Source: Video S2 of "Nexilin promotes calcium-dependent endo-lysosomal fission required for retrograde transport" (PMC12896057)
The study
The authors deplete actin regulators by siRNA in cultured human cells and ask how one of them, the F-actin-binding protein nexilin, affects late endosomes and lysosomes (LE/Lys), including their size, calcium and dynamics.

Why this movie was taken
It is part of the calcium experiments. Live U2OS cells depleted of nexilin were loaded for 30 min with Fluo-4 AM, a fluorescent calcium probe (brighter with more calcium) that the authors use to measure signal in LE/Lys and cytosol. ML-SA1 (20 µM), an agonist of the lysosomal calcium channel TRPML1, was added before imaging, so there is no pre-drug period; no untreated cell is shown. Spinning disk confocal, one frame every 2 min; printed clock 00:00 to 58:00 (min:s). Left: wider view, signal white on black. Right: apparently the boxed area enlarged with inverted contrast, so darker means more signal. Scale bars 5 µm.

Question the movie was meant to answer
After ML-SA1 is added to nexilin-depleted cells, does the Fluo-4 signal or the shape, size or number of the labelled compartments change over the hour, and if so how?

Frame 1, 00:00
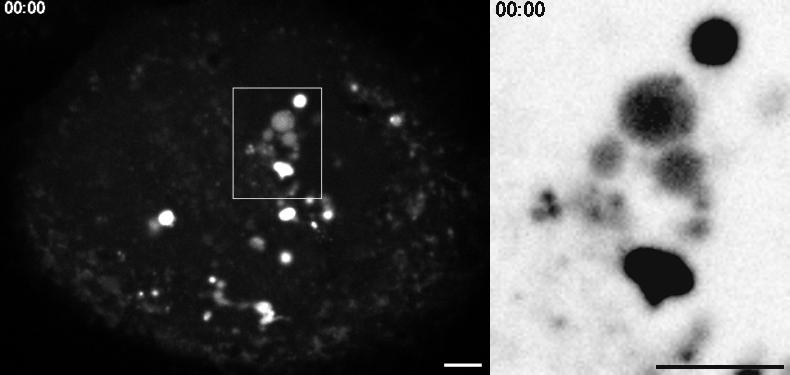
Late endosomes and lysosomes are acidic, degradative organelles that also store calcium. They keep their size in balance by fusing with one another and by splitting or budding off tubules, and in other work actin on endosomes helps with the splitting. TRPML1, a channel in their membrane normally gated by the lipid PI(3,5)P2, lets luminal calcium out into the cytosol, where it can influence fission, transport and exocytosis. ML-SA1 forces this channel open, so the experiment asks how the compartments of a cell lacking nexilin behave under sustained TRPML1 activation.

In this U2OS cell, Fluo-4 is concentrated in discrete compartments that are probably LE/Lys, although no lysosomal marker confirms it, while the cytosol is dim. The compartments are heterogeneous: a cluster of round, moderately labelled vacuoles, the largest about 3 µm across, sits between two much brighter bodies, one round and one irregular, with small puncta beside them. Elsewhere, an elongated bright structure suggests a tubule or a chain of vesicles. The difference in brightness could reflect calcium, but also trapped dye or luminal pH, which weakens Fluo-4's calcium binding when acidic; the brightest bodies look saturated. Because the drug is already present, this is not a resting baseline, and the large vacuoles cannot yet be attributed to either nexilin loss or ML-SA1.

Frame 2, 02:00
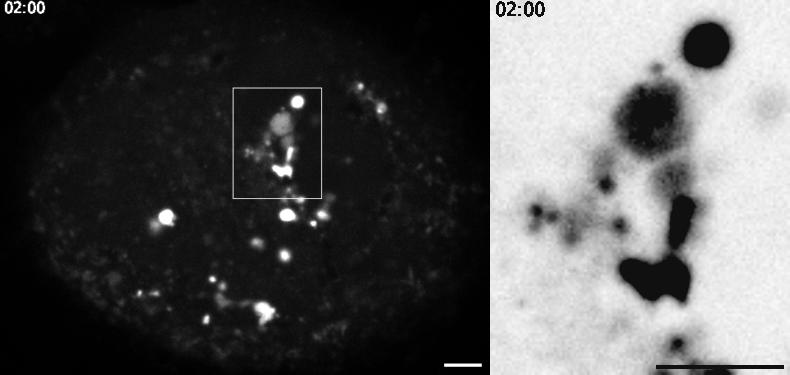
The LE/Lys-like compartments are reorganising locally within two minutes, with no obvious cell-wide rise in cytosolic Fluo-4. A strongly labelled rod, about 2 µm long, now lies between the paler medium-sized vacuole and the irregular bright body, where only faint small vesicles sat before. The irregular body has also become flatter and more indented, and the rod's end nearly touches it. The rod may therefore be a piece or tubule drawn out of that body, probably by motors pulling along microtubules, but an organelle arriving from elsewhere or from another focal plane would look the same at this frame interval.

The largest vacuole keeps roughly its size and is slightly more strongly labelled, while the two smaller vacuoles below it are paler and distinct puncta appear nearby. Movement through the confocal plane could explain those differences, so they are not yet evidence of calcium release or fission. Most bright compartments elsewhere hardly move.

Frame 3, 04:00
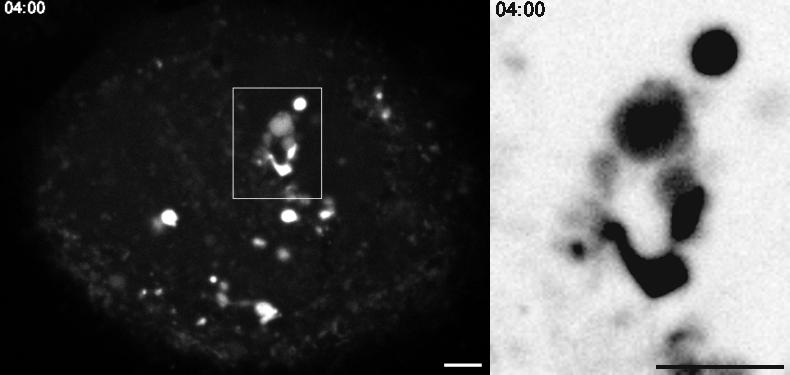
The irregular bright compartment is remodelling its membrane: it has narrowed on one side into an arm about 2 µm long that ends in a small knob. This looks like a tubule being drawn out, probably by microtubule motors. However, the knob lies almost where a separate punctum sat at 02:00, so that vesicle may instead have docked or fused with the body. No piece has visibly detached, so this is not yet fission. The rod persists, broader and tilted, with one end against the paler vacuole and the other still close to the irregular body. That makes a brief passer-by less likely, but leaves its origin open.

The largest vacuole gains Fluo-4 signal for a second interval without obvious swelling, while cytosolic signal stays low. This is not what simple emptying of its calcium would give. Rising luminal calcium or pH, dye delivery from neighbours, or a focus shift could each explain it.

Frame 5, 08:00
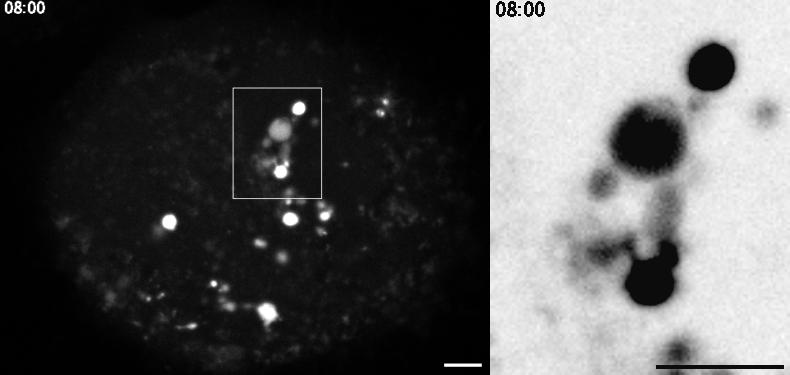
The irregular bright compartment has given up its extensions and rounded up, so over this interval it is consolidating rather than visibly breaking apart. Its long arm was gone by 06:00, leaving a compact body with only faint strands. Loss of motor pull would let membrane tension draw such a tubule back in, although the arm may instead have pinched off or left the focal plane.

The rod shrank by 06:00 to a small piece trailing a thin tubule along the pale vacuole toward the largest one. By 08:00 a knob sits on the round body where the piece had been nearing it. This suggests that the rod partly returned to or fused with the body, but docking would look similar. The largest vacuole is more uniformly labelled and sharper-edged, still without clear swelling.

The whole cell is also drawing in: its left margin has moved inward by roughly 3–4 µm since 00:00, and its visible footprint is about a tenth smaller. Retraction of a rounding cell would do this, as would a plane sliding to a higher, narrower section, so compartments may be carried through focus. Cytosolic Fluo-4 stays low, giving no sign of sustained cell-wide calcium release; brief transients would be missed.

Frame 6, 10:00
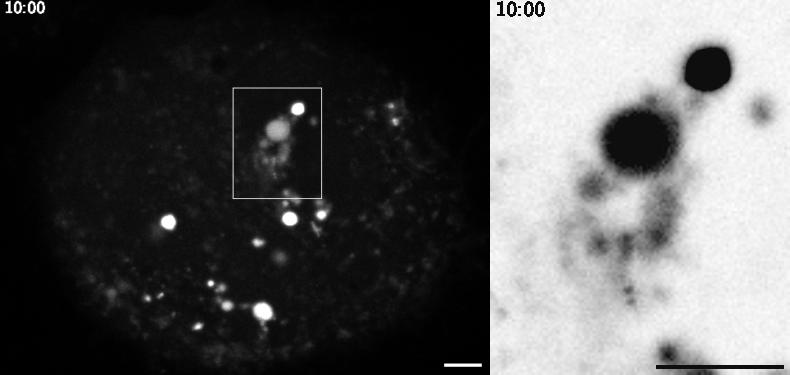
The cell has lost one of its brightest LE/Lys-like compartments from this plane within two minutes: the round body with its knob is gone, leaving a row of weakly labelled vesicles and two tiny puncta. The consolidation noted at 08:00 was therefore short-lived, or the body was already on the move. Motor transport out of the confocal plane is the simplest explanation, since no matching new body appears elsewhere. Exocytosis, which TRPML1 activation promotes in other work, membrane rupture or fragmentation would also remove it. The faint remnants look too weakly labelled to account for its content, and some of that pale material was there before.

The largest vacuole's core is now uniformly labelled, but it is not clearly larger and remains paler than the lost body, which argues against wholesale fusion. Cytosolic Fluo-4 stays low, although released calcium could be cleared between frames. Near the cell's lower edge, another bright compartment has rounded up, while most others persist, so the loss is local.

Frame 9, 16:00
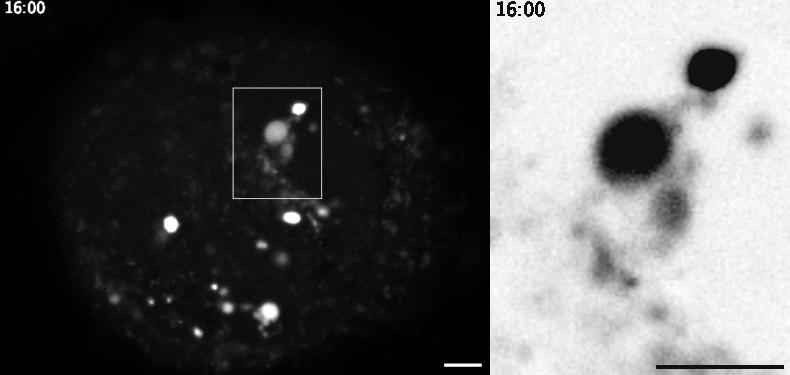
The pale vacuole beside the largest one persists while the weaker material around it thins out. It was a long, blurred shape at 08:00–10:00 and has shortened by 12:00 into a discrete oval, roughly 1.5 by 2 µm, still there at 16:00. Because it keeps its place, it is probably the vacuole visible there from the start, freed of the rod and neighbouring vesicles, rather than a new compartment. The smaller vacuole on the other side is no longer distinct from 12:00. A brighter punctum present only at 14:00 probably passed through the plane.

The largest vacuole stays about 3 µm across. In the wider view, where it is not saturated, its core is about a fifth brighter at 12:00 than at 00:00 and then holds, so minutes of TRPML1 agonist have not emptied it of signal. The lost bright body has not returned, so brief defocus is less likely.

Near the lower edge, the rounded bright compartment gains a paler companion pressed against it by 14:00, where only small fragments lay before; vesicle fusion or a vacuole entering the plane could produce it. Beside the central round body, thin tubules about 2–3 µm long appear, so tubulation continues elsewhere. Cytosolic Fluo-4 is slightly lower than at the start.

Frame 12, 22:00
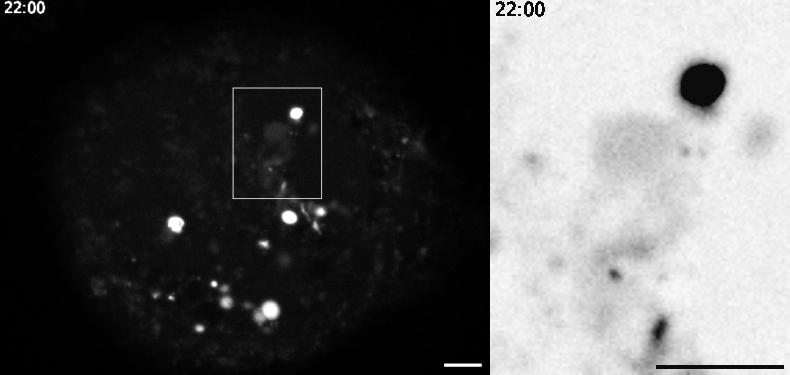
The largest vacuole abruptly loses almost all its Fluo-4 signal after holding it through 20:00, becoming slightly more oval. By 22:00 only a pale, soft-edged patch of similar extent remains, and the oval compartment beside it fades into faint material in the same two minutes. The bright neighbour stays sharp and rounds up, so a general focus loss or bleaching is unlikely.

A sudden drop in luminal calcium would fit, but so would dye loss through membrane rupture or exocytosis, or re-acidification weakening Fluo-4's calcium binding. TRPML1 opening alone does not explain a delay of at least 20 minutes or why only some compartments respond. The paired fading suggests a connection or shared trigger, but both could also have moved together out of the confocal plane, leaving blur. Neither visibly divides first, and cytosolic Fluo-4 does not rise at 22:00; a brief transient would be missed. Just below, a short rod about 1 µm long, distinct by 20:00, remains, so some small compartments persist nearby.

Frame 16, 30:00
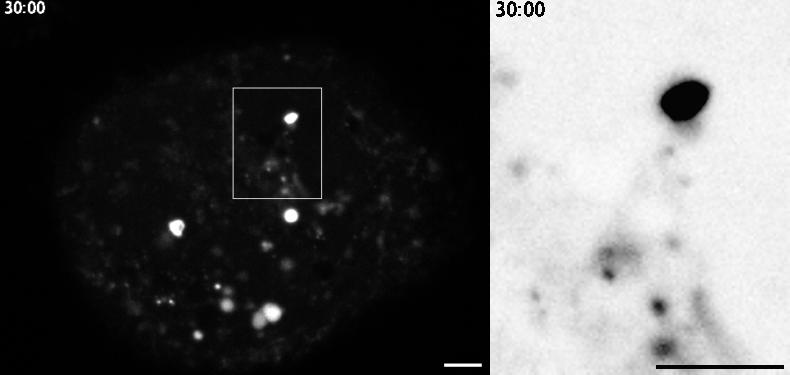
The largest vacuole has now lost its remaining Fluo-4 signal, yet it probably has not left. By 24:00 a rounded area of similar size, darker than the surrounding cytosol, occupies its place and persists to 30:00; smaller dark areas lie nearby, one close to the former oval. These look like compartments whose lumens have gone dark. This weakens my 22:00 suggestion that they moved out of the plane, and also simple rupture, which should equalise lumen and cytosol. Luminal calcium loss, dye efflux or re-acidification remain possible.

Beside the central round body, a compact bright vesicle comes apart: still round at 26:00, it is drawn into an irregular, branched strand at 28:00, and its peak signal has more than halved by 30:00. That looks like a vesicle tubulating, though rupture or a focus shift could contribute. A thin tubule about 4 µm long reaches up from this region at 26:00 and then fades.

The bright neighbour keeps its signal but becomes oval, then angular, with a paler bulge beneath it, and shifts about 1 µm inward. The lower-edge companion vacuole enlarges, its labelled area rising by about half, so swelling or fusion is occurring locally. Cytosolic Fluo-4 declines by roughly a third, the reverse of a calcium rise; dye loss, bleaching or falling calcium could cause this.

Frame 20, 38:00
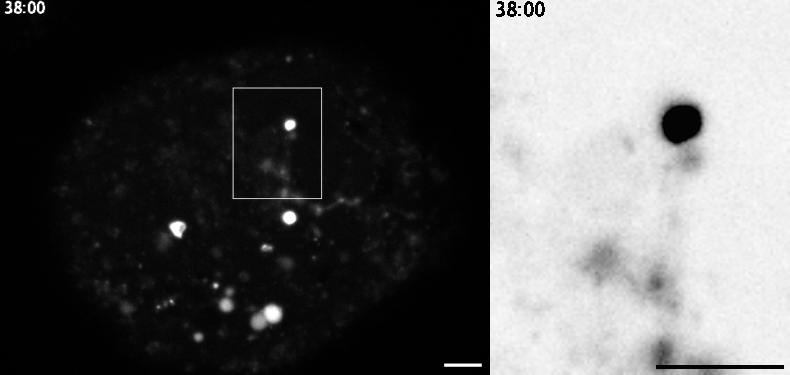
The largest vacuole's dark remnant gives way to weak signal: its rounded area was still clear at 32:00, matched the cytosol at about 34:00, and by 36:00–38:00 holds a faint haze slightly brighter than the cytosol. Permeabilisation alone would equalise lumen and cytosol but not take the site above it. Slow relabelling of the same compartment, or another weakly labelled one moving into place, above or below the plane, fits better.

The bright neighbour recovered a rounder shape by 32:00, so the earlier deformation was reversible. It then moved a further 0.7 µm or so deeper into the cell, past the vanished vacuole's site, with its paler lobe alongside, suggesting attachment or tethering. By 38:00 the lobe stands slightly apart, which could be early fission or a separate docked vesicle.

Where the vesicle near the central round body came apart, irregular patches become by 34:00 a thin, beaded strand, about 6 µm long, or nearer 10 µm with the beads in line with it, still present at 38:00. This probably continues that vesicle's tubulation, but a chain of vesicles on a microtubule would look similar, and Fluo-4 can also label mitochondria. Most bright compartments persist and cytosolic signal stays low, so remodelling remains local.

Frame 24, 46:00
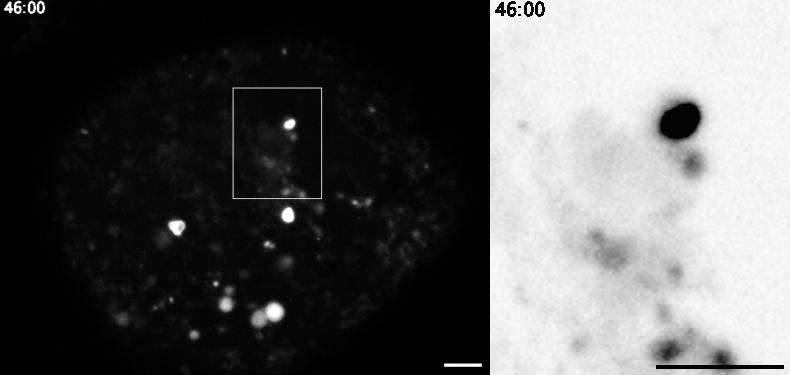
The bright neighbour keeps deforming, and its paler lobe now resolves into a separate compartment. The body elongates by 42:00 and stays oval while its axis turns, as changing pull from motors or membrane contacts could produce. The lobe still touched it at 40:00 and 44:00, so the gap I noted at 38:00 was not a lasting separation. By 46:00 the lobe is a compact vesicle, somewhat under 1 µm across, with a clear gap. This could be fission, but a docked vesicle letting go, or one coming into focus, would look the same.

The faint haze at the vanished vacuole's site strengthens steadily, while cytosolic Fluo-4 goes on falling, so something there is gaining label or entering the plane rather than sharing the cytosol's decline. Below, smeared material becomes two puncta by 44:00, and the long strand shortens to a beaded segment of about 3 µm. Fragmentation or movement out of the plane could explain the shortening.

The large bright compartments persist without general swelling. The lower-edge companion vacuole is the exception: its labelled area is now about twice that at 14:00–22:00, and it is still pressed against its brighter neighbour without merging.

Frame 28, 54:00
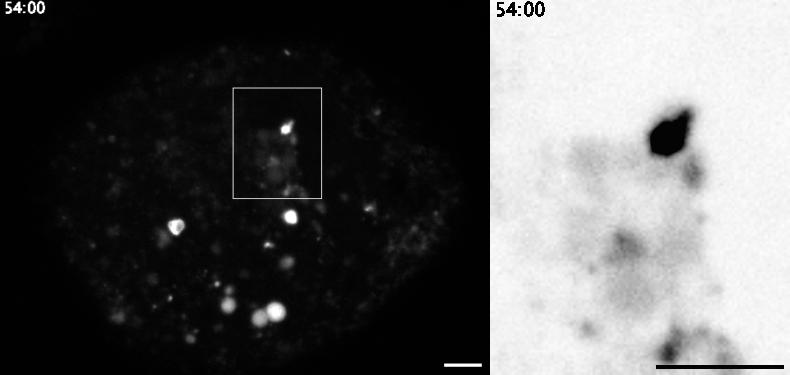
The bright neighbour is being stretched again, this time into a pointed tip. It rounds up by 50:00, becomes teardrop-shaped at 52:00, and by 54:00 carries a tapered protrusion somewhat under 1 µm long. Its main body shifts slightly toward the vanished vacuole's site while the tip stays near its former far edge, as if held there. An anchored membrane contact would do this, as would a motor starting to draw out a tubule; nothing pinches off. The paler vesicle stays beside it and nearly touches it again at 48:00–52:00, so the gap at 46:00 was not lasting separation, and tethering fits better than completed fission.

The haze around the vanished vacuole's site keeps gaining signal and by 54:00 resolves into several soft, rounded patches, each roughly 1.5–2 µm across. These could be weakly labelled vacuoles refilling with label, or vacuoles just outside the plane; none yet matches the lost one in size or brightness. Below, the two puncta give way to a curved outline about 2 µm across by 54:00, possibly a dark-lumened vacuole's rim or a bent tubule. The beaded strand shrinks to a short spot. Other large compartments persist, while cytosolic Fluo-4 remains low.

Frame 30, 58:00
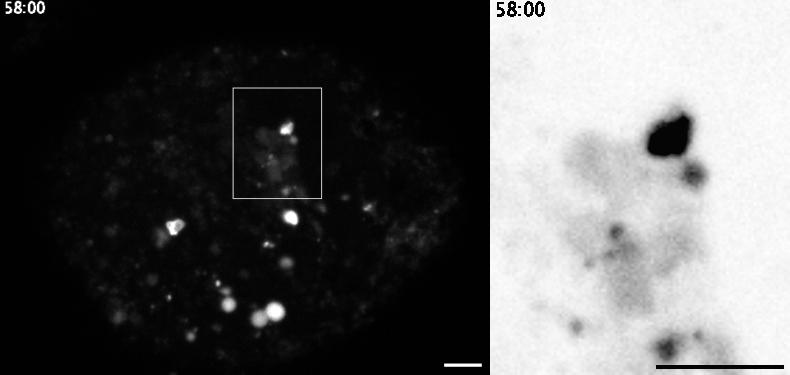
The bright neighbour does not shed its extension: the pointed tip broadens into a blunt lobe at 56:00 and is still there at 58:00, leaving an angular body about 2 µm long. The pull on its membrane is therefore sustained for several minutes without producing fission. The paler vesicle beside it rounds up and labels more strongly by 56:00 but stays close, as a tethered compartment would; a focus shift could also sharpen it.

The patches around the vanished vacuole's site strengthen further, with small puncta among them. They now stand well above the cytosol, so this region is regaining labelled compartments, although no single vacuole like the lost one has re-formed. Below, the curved outline fades to a compact spot, a tiny punctum and haze, so it was not a stable vacuole rim.

Over the hour, individual compartments lost, gained or kept signal independently, and one lower-edge vacuole about doubled in labelled area, with no general swelling or confirmed fission. Cytosolic Fluo-4 did not rise but fell by more than half, and the cell's footprint shrank by about a fifth, mostly by 30:00. Without untreated or nexilin-expressing cells here, neither ML-SA1 nor nexilin loss can be credited with these changes.

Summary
Late endosomes and lysosomes store calcium, keep an acidic lumen and balance fusion against tubulation and fission. ML-SA1 opens TRPML1, which releases luminal calcium. In this nexilin-depleted U2OS cell, probable LE/Lys of very different Fluo-4 brightness remodelled locally throughout the hour. An irregular bright body extended an arm, rounded up by 08:00 and was gone from the plane by 10:00. The largest vacuole, about 3 µm across, brightened by about a fifth by 12:00, held until 20:00, lost most of its signal by 22:00 and was darker than the cytosol from 24:00 to 32:00. From about 36:00 its site slowly regained signal, as several faint rounded patches by 54:00–58:00. Its bright neighbour moved about 4 µm inward, deforming repeatedly. A vesicle near the central round body was drawn out after 26:00 and a beaded strand ran from its place by 34:00. Near the lower edge, an irregular body rounded up and a paler vacuole grew against it. The cell's footprint shrank by about a fifth, mostly by 30:00, through retraction or a focus shift.

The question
The movie answers this partly. Signal, shape, size and number all changed, but mostly compartment by compartment. The clearest signal change is the largest vacuole's loss between 20:00 and 24:00. The one cell-wide change is a slow fall in cytosolic Fluo-4, by more than half over the hour; no cytosolic rise appears at any frame. Compartments that held or gained signal meanwhile argue against uniform bleaching, but cytosolic dye loss, partial bleaching, lower calcium or a focus change could explain the fall. The enlarged area goes from several labelled compartments to one large bright body by 38:00, with faint ones returning later. Most compartments did not swell, but the lower-edge companion about doubled in labelled area between 22:00 and 40:00. No fission was confirmed. Saturation, one focal plane and two-minute sampling limit measurement. Without pre-drug frames or controls, neither ML-SA1 nor nexilin loss can be assigned as the cause. In the companion movie without ML-SA1, nexilin-depleted cells also contain large dark-lumened Rab7b-rimmed vacuoles, so large vacuoles alone do not require the drug.

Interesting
First, the largest vacuole went dark within about four minutes while its neighbour stayed bright, and faint signal later returned to its site. Calcium loss, dye escape or re-acidification could explain the darkening; in other cells ML-SA1 acidifies lysosomes within 10–20 min (PMC11599452), which would weaken Fluo-4's calcium binding. I am confident of the signal loss, not its cause, nor that the later patches are the same compartment. Co-loading a calcium-insensitive dextran, a luminal pH probe and a galectin-3 rupture reporter, with fast z-stacks, would separate these.

Second, near the lower edge the irregular body can be followed as it rounds up by about 12:00, and the bent chain beside it condenses into a round vesicle by 10:00. A paler vacuole then appears against the rounded body at 14:00 and enlarges without merging. I am confident of the rounding and growth, but not whether fusion, swelling or focus drives the growth. LAMP1 imaging every few seconds in 3D, with and without ML-SA1 and with nexilin restored, would test this.

Third, the bright neighbour repeatedly deformed without dividing while a paler vesicle stayed close, and the vesicle near the central body seems to have tubulated. This suggests membrane pulling and tethering without completed fission, with moderate confidence. In other cells, actin regulators at the bud neck help recruit ER and complete endosome fission (PMC9274145), so labelling actin, ER and microtubules in cells with and without nexilin could show which step, if any, is missing.

